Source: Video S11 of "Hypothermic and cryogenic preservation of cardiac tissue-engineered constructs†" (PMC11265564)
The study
The authors build cardiac constructs from human iPSC-derived cardiomyocytes (90%) and human fetal cardiac fibroblasts (10%) in a gelatin/collagen hydrogel, held by a melt-electrowritten polycaprolactone scaffold of hexagons (side 400 µm). They test whether constructs survive and function after three days of cold or frozen storage.

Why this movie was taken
It belongs to a comparison of cardiomyocyte ages and storage methods. This one is the unpreserved control, made with day-21 cardiomyocytes, at time point D7+3 (7 days of culture plus 3 more). Single-panel bright-field recording, no fluorescent marker, camera on a microscope, construct on a 37 °C warm plate. The methods state twenty-second recordings; no clock or scale bar is printed. Many frames are duplicates (about 418 distinct of 2507).

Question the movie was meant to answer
Does the construct show contraction, and if so, where, how often, and how coordinated is it across the field?

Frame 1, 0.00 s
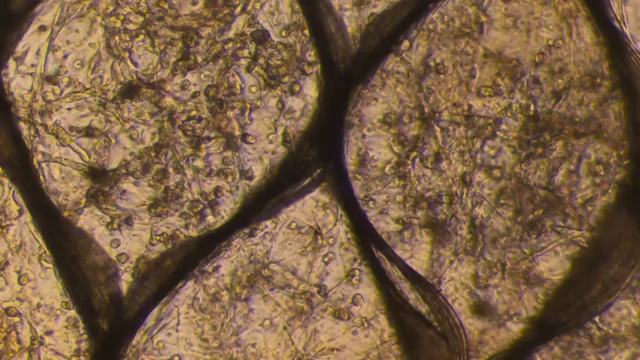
This construct is a small piece of engineered heart muscle: human iPSC-derived cardiomyocytes, mixed nine to one with fetal cardiac fibroblasts, live in a gelatin/collagen gel held by polycaprolactone walls. Those walls are the dark struts, whose stacked fibres separate in places, and the cells fill the compartments between them.

Cardiomyocytes at this immature stage usually pace themselves. Each spontaneous depolarisation lets calcium in, triggers further release from internal stores and makes the sarcomeres shorten. Gap junctions can pass the beat from cell to cell, so synchrony depends on continuous contacts, while fibroblasts anchor and remodel the matrix. As the unpreserved control, this construct should show how well day-21 cardiomyocytes beat together after ten days in culture without cold or freezing stress.

The cells are unevenly distributed. Dense, interlaced clusters in the two large compartments adjoin clearer gel with scattered rounded cells, and thin elongated processes run between cells and near some walls, probably from fibroblasts or spread cardiomyocytes. The rounded cells may be poorly spread or dying; bright field cannot identify type or viability. The clusters could form a connected beating network, but a single frame cannot reveal contraction or its phase. Cyclic displacement of cells relative to the struts would be the evidence.

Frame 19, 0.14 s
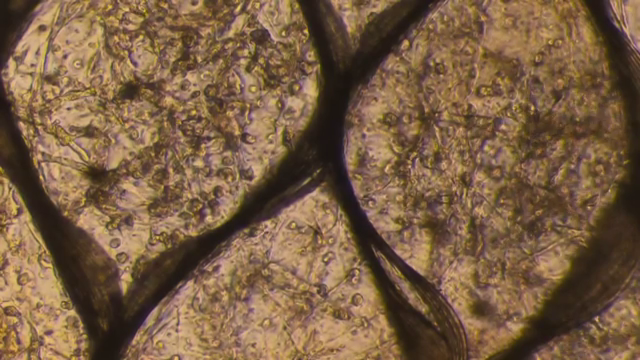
The heart-muscle network is between beats for most of this first 0.14 s, but the next beat is already starting at its margins. In the left compartment the cells finish a small residual recoil within about 0.08 s, probably the tail of a beat that began before the recording, and then lie still. By 0.12 s the tissue in the partly visible compartment beyond the left-hand strut is moving, and a group low in the right compartment has begun to shift. Most of the right compartment, the lower compartment and the polycaprolactone struts are still at rest, so this is local pulling rather than drift or a focus change.

In the resting cells cytosolic calcium is presumably low while a pacemaker depolarisation builds, but bright field reports neither. The early movers could be the leading edge of one wave entering from outside the field, or separate groups with their own pacemakers. A movement that spreads through the dense tissue and then reverses would show which cells share a beat.

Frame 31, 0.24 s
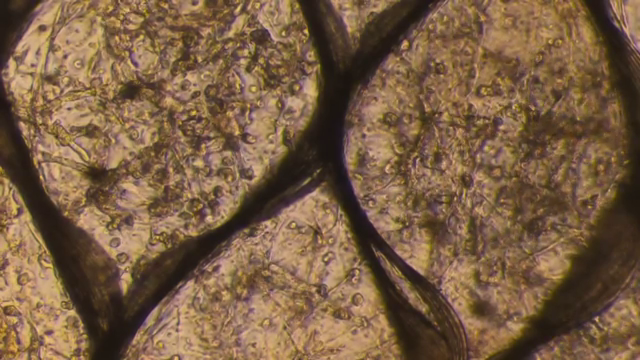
Cardiomyocytes throughout the right-hand compartment now shorten together. They pass half of their movement at about 0.18 s and are close to fully displaced by 0.24 s; within the cluster a dark cell becomes more sharply outlined and a branched cell node shifts. The lower compartment follows, half-way at about 0.23 s, while the left compartment is only just starting at the end and the struts hold still, which argues against stage drift or a global focus shift.

A rise within about 0.1 s across the whole compartment is what electrically coupled cardiomyocytes would show when one depolarisation releases calcium in all of them nearly at once; rounded cells that move less may be poorly attached. The order, with the tissue beyond the left-hand strut first, then the right compartment, then the lower one, suggests that one beat is passing between compartments with delays. Independent pacemakers firing in this order by chance would look the same in a single beat. No relaxation has followed yet, so only the first half of a beat has been seen.

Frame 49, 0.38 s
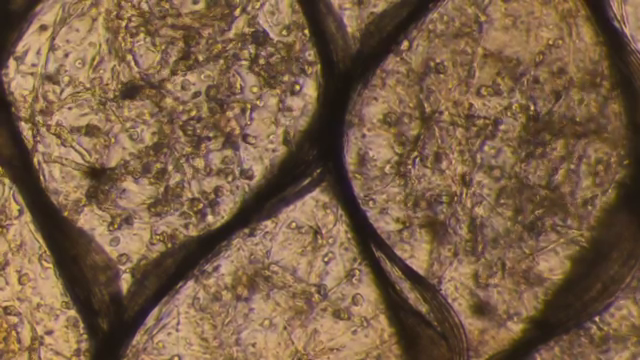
Cardiomyocytes of the left compartment now shorten in their turn. They pass half of their movement at about 0.27 s, are nearly fully displaced by 0.32 s and hold to 0.38 s, with cell outlines and processes shifting across the cluster. The struts barely move, so the cells are pulling on one another and on the gel. A short hold after a fast onset would fit calcium still keeping cross-bridges engaged.

A separate band of cells on the side of the left compartment that faces the strut junction stays still until the rest of the cluster is contracted, and only starts to move at about 0.35 s. In the right compartment the tissue is just beginning to relax at the end of the interval, as the softening of its dark cell suggests. The left cluster therefore follows the right by about 0.09 s, and the strut-facing band follows the left cluster by nearly as much again. Slow conduction around or through the struts and across weak contacts could produce this, as could independently paced groups; a lag that stays fixed over repeated beats would favour conduction.

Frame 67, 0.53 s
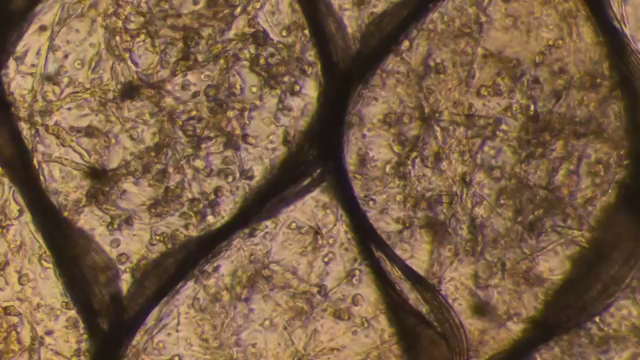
The cardiomyocyte network now relaxes, compartment by compartment, in the order in which it shortened. The right compartment has lost half of its displacement by about 0.41 s and is at rest by 0.48 s. The left cluster holds through 0.43 s, is half-way back at about 0.51 s, and is still returning at 0.53 s. Calcium being pumped back and cross-bridges detaching, helped by recoil of the gel, would produce this return. Shortening and return together last about 0.24 s at half-height, which makes this the first complete beat in the recording.

The strut-facing band of the left compartment does the opposite: it reaches its full contraction at about 0.48 s, while the cells beside it let go. It is thus a late-firing group within the same compartment, so the left cluster is not mechanically uniform. The right compartment leads the left by about 0.1 s both on the way in and on the way out, which supports a real delay. The sudden crispness in all compartments at 0.48 s is a refresh of the recording and says nothing about contraction.

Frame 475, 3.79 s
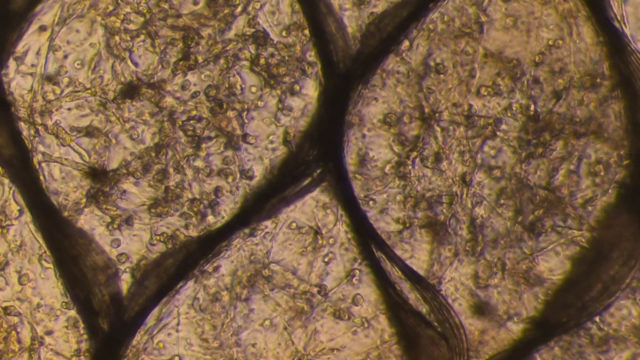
The cardiomyocyte network beats steadily and in most of the field together. The left cluster shortens six more times between 0.81 and 3.51 s, one beat every 0.54 s, or about 112 per minute. The right compartment shortens equally often and leads it by about 0.08 s each time; the lower compartment falls in between. A lag that stays fixed from beat to beat is hard to explain by independent pacemakers, so the compartments are probably coupled electrically, with a delay at the struts. The recording refreshes every 0.48 s, a different period, so it cannot create this rhythm.

The strut-facing band of the left compartment contracts only three times, at 1.43, 2.51 and 3.59 s, each time about 0.09 s after the left cluster and after every second beat. It stays contracted for about 0.42 s, nearly twice as long as its neighbours. At 3.79 s the main network is almost at rest while this band is fully contracted and a pale gap has opened beside it. Cells that recover slowly, or that are weakly coupled, would miss alternate beats in this way. Small groups low in the left and right compartments move at other intervals, about 0.9 s and 1.2 s, unrelated to the main beat. The struts show no bending, so the soft gel takes up the strain.

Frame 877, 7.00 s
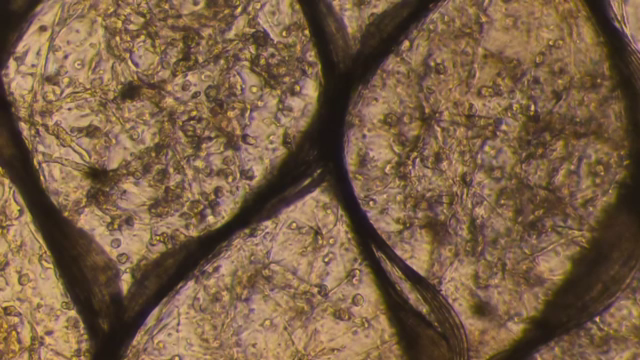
The cardiomyocyte network keeps its rhythm, with six more beats of the left cluster since 3.79 s at the same 0.54 s interval. The last one is clear: the left cells are still at 6.67 s, half-shortened at 6.73 s, fully shortened by about 6.83 s and half relaxed at 6.97 s. A thin process near the strut straightens and slackens with them, as a tether between shortening cells would, while the dark cell body and strut barely move. Rise and return each take just under 0.1 s, which would fit quick calcium release followed by prompt reuptake, with the gel recoiling.

The right compartment beats first, at 6.67 s, and has returned almost to rest by 6.95 s, so it still leads by about 0.06–0.1 s rather than moving in the same instant. At 7.00 s part of the left compartment has not regained its resting outlines. That part is the strut-facing band, which contracted at 6.82 s, again after skipping a beat, and is still held. Two different contraction times therefore coexist a short distance apart. The layout between beats matches 3.79 s outside this band, so beating continues without visible remodelling.

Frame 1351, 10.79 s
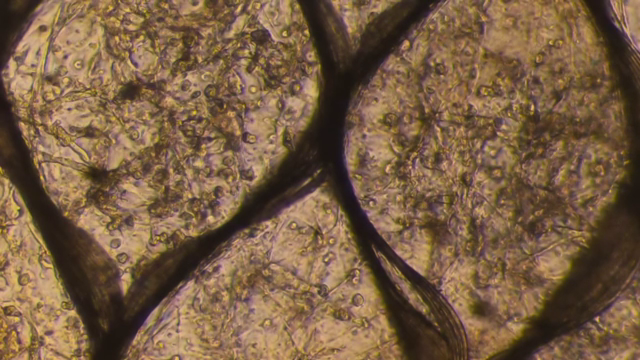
The cardiomyocytes continue to beat at an even 0.54 s interval, seven times in the left cluster since 7.00 s. In the last of these they are still at 10.43 s, half-shortened at 10.49 s and fully shortened from about 10.55 to 10.63 s; they are half-relaxed at about 10.72 s and almost at rest at 10.79 s. The thin process near the strut straightens as they shorten and slackens as they let go, while the dark cell body and struts stay put. Recurrence in the same place suggests that the same cells pull through the same attachments on every beat. The return takes about as long as before, so there is no sign of slowed relaxation.

The strut-facing band is in the opposite phase. It had contracted at about 10.05 s and relaxes between 10.35 and 10.55 s, just as the left cluster shortens, so one neighbour lets go while the other pulls. It does not respond to the beat at 10.49 s, its skipped one. The right compartment shortens at about 10.41 s, once again just ahead of the left. With the lead preserved over many beats, the main network behaves as a coupled unit, while this band answers only alternate beats.

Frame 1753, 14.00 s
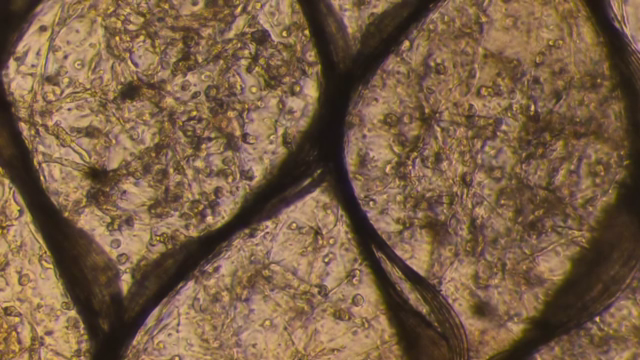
The left cluster's cardiomyocytes twitch six more times since 10.79 s, and the last beat reverses almost fully within the interval. They rest through about 13.67 s; by 13.71–13.79 s the cluster's middle realigns and the thin process near the strut straightens. The cells are half-relaxed at about 13.95 s and near their resting arrangement at 14.00 s. The dark cell body and strut hardly move, so the pull is taken up by cells and gel. Shortening as calcium reaches the myofilaments, then reuptake and gel recoil, would explain this sequence.

The right compartment shortens fully too, at about 13.63 s, so its lead of roughly 0.09 s is preserved. The strut-facing band, which had contracted at 13.28 s, relaxes from about 13.6 to 13.8 s and again ignores this beat, so its two-to-one pattern has not slipped. At 14.00 s both this band and the right compartment are at rest and the pale gap beside the band is closed. The layout returns with each cycle, which suggests that repeated beating deforms the tissue elastically, without visible detachment or rearrangement.

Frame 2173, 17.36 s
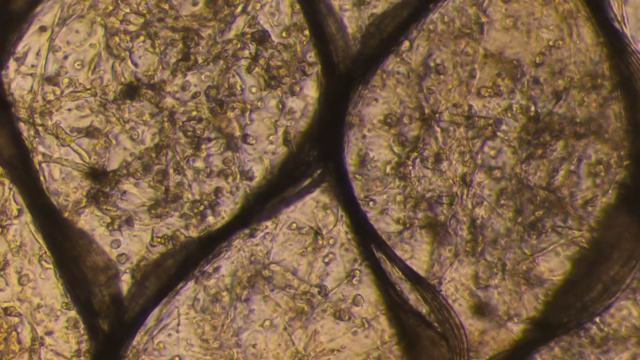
The left cluster's cardiomyocytes are still beating every 0.54 s late in the recording, with six more beats since 14.00 s and no decline in how far they move. In the last one they rest through about 16.90 s; by 16.95–17.03 s the cluster's middle realigns and the thin process near the strut straightens. They relax from about 17.15 s and are close to rest by 17.23–17.27 s. The dark cell body and the struts stay in place, so force is again absorbed within the cells and soft gel. A constant amplitude and a complete return are what calcium reuptake that keeps pace with the beat would give, though calcium itself is not reported.

The right compartment had shortened at about 16.86 s, and at 17.36 s it is already starting the next beat while the left cluster is still at rest. The tissue beyond the left-hand strut is further into that same beat. This is the sequence seen at the start of the recording, so the beat keeps the same order of compartments, probably because it comes from the same source outside the field. The strut-facing band contracted at 16.49 s, relaxed as the left cluster shortened and skipped this beat, as before.

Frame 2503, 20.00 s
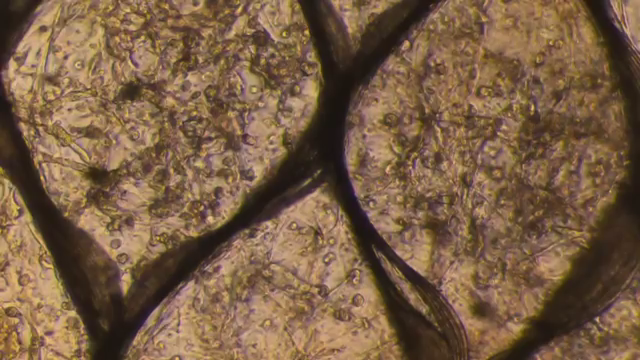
The cardiomyocytes finish the recording on an unchanged rhythm, with five more beats of the left cluster since 17.36 s. In the last one the cells rest until about 19.58 s, are half-shortened at 19.63 s and fully so by 19.70 s, when the process near the strut is straight; they are half-relaxed at 19.86 s and at rest by 19.94 s. The main cluster therefore recovers as quickly as before. What has not regained its resting form at 20.00 s is the strut-facing band, which contracted at 19.72 s and is still held, as its longer contraction would predict.

The right compartment shortened at 19.53 s, still about 0.1 s ahead, after the same number of beats as the left over the whole recording. The dark cell body and struts again barely move, so the gel and cell contacts take up the pull. The unpreserved construct thus contracts about 112 times per minute across all compartments, in a repeated order. The strut-facing band contracts 19 times against 37 for the cluster beside it, after every second beat without a slip. A fixed two-to-one ratio points to cells that are coupled to the network but cannot follow every beat.

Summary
The cardiomyocytes beat spontaneously and regularly at about 112 per minute: 37 beats in 20 s, 0.538 s apart, varying by less than 0.01 s in the left cluster. This beat dominates about three quarters of the tissue in view and appears in every compartment. Each contraction lasts about 0.24 s, reverses fully and does not fade. Cells typically move about 1 µm and at most about 5 µm, if the hexagons keep their 400 µm sides, while the polycaprolactone struts show no detectable bending. The cells probably cycle calcium on and off their sarcomeres and deform the gel elastically; calcium itself is not reported.

Each beat follows the same order: tissue beyond the left-hand strut, the lower right corner, the right compartment, the lower compartment 0.05 s after it, and the left compartment 0.08 s after it. Within a compartment the movement is nearly simultaneous and the delay falls at the struts. The kymograph happens to cross the main exception, a band in the left compartment facing the strut junction. It contracts 19 times, 1.08 s apart, about 0.1 s after every second beat of its neighbours, and for nearly twice as long. Its 56 per minute is therefore not the rate of the construct.

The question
Largely answered. The construct contracts in all compartments, about 112 times per minute, and most of the field is coordinated one-to-one, with fixed delays. Coordination is incomplete: besides the two-to-one band, small groups keep their own time, about 65 per minute low in the left compartment, and 51 and roughly 27 per minute in the right. Movement is a late sign of excitation, so the order is mechanical and does not prove the electrical route. The source lies outside the field or at its edge. The neighbouring recording of the cold-stored construct also beats, mostly at one rate with a region at another, so one movie of each says little about how well preservation works. The place of this file among the numbered supplements supports its identity as Video S11.

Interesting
First, the strut-facing band may show two-to-one conduction block: its longer contraction suggests slow recovery, so every second impulse could arrive too early. Two-to-one block with conduction delay has been recorded in human iPSC-derived atrial-like cardiomyocytes paced fast through a narrow-to-wide junction (PMC6610482). A slower pacemaker in the band, entrained by the network, would look the same. The ratio is certain, the cause is not; pacing below 1 Hz while mapping voltage should restore one-to-one beating if block is the cause.

Second, the struts may delay the beat without stopping it. Fibroblasts can relay excitation between cardiomyocyte strands over about 300 µm, with a substantial local delay (PMC5081362), so fibroblast bridges over or through the walls are possible, as are detours outside the field. I am confident of the delay but not of its route; voltage mapping with connexin-43 staining and cutting single bridges would test it.

Third, the groups at other rates drift freely against the main beat, so they are probably electrically isolated yet carried passively by the shared gel. This would argue that mechanical pull alone does not entrain them. Confidence is moderate; calcium imaging would show whether any impulses reach them, and repeating the movie on later days would show whether they join the network.

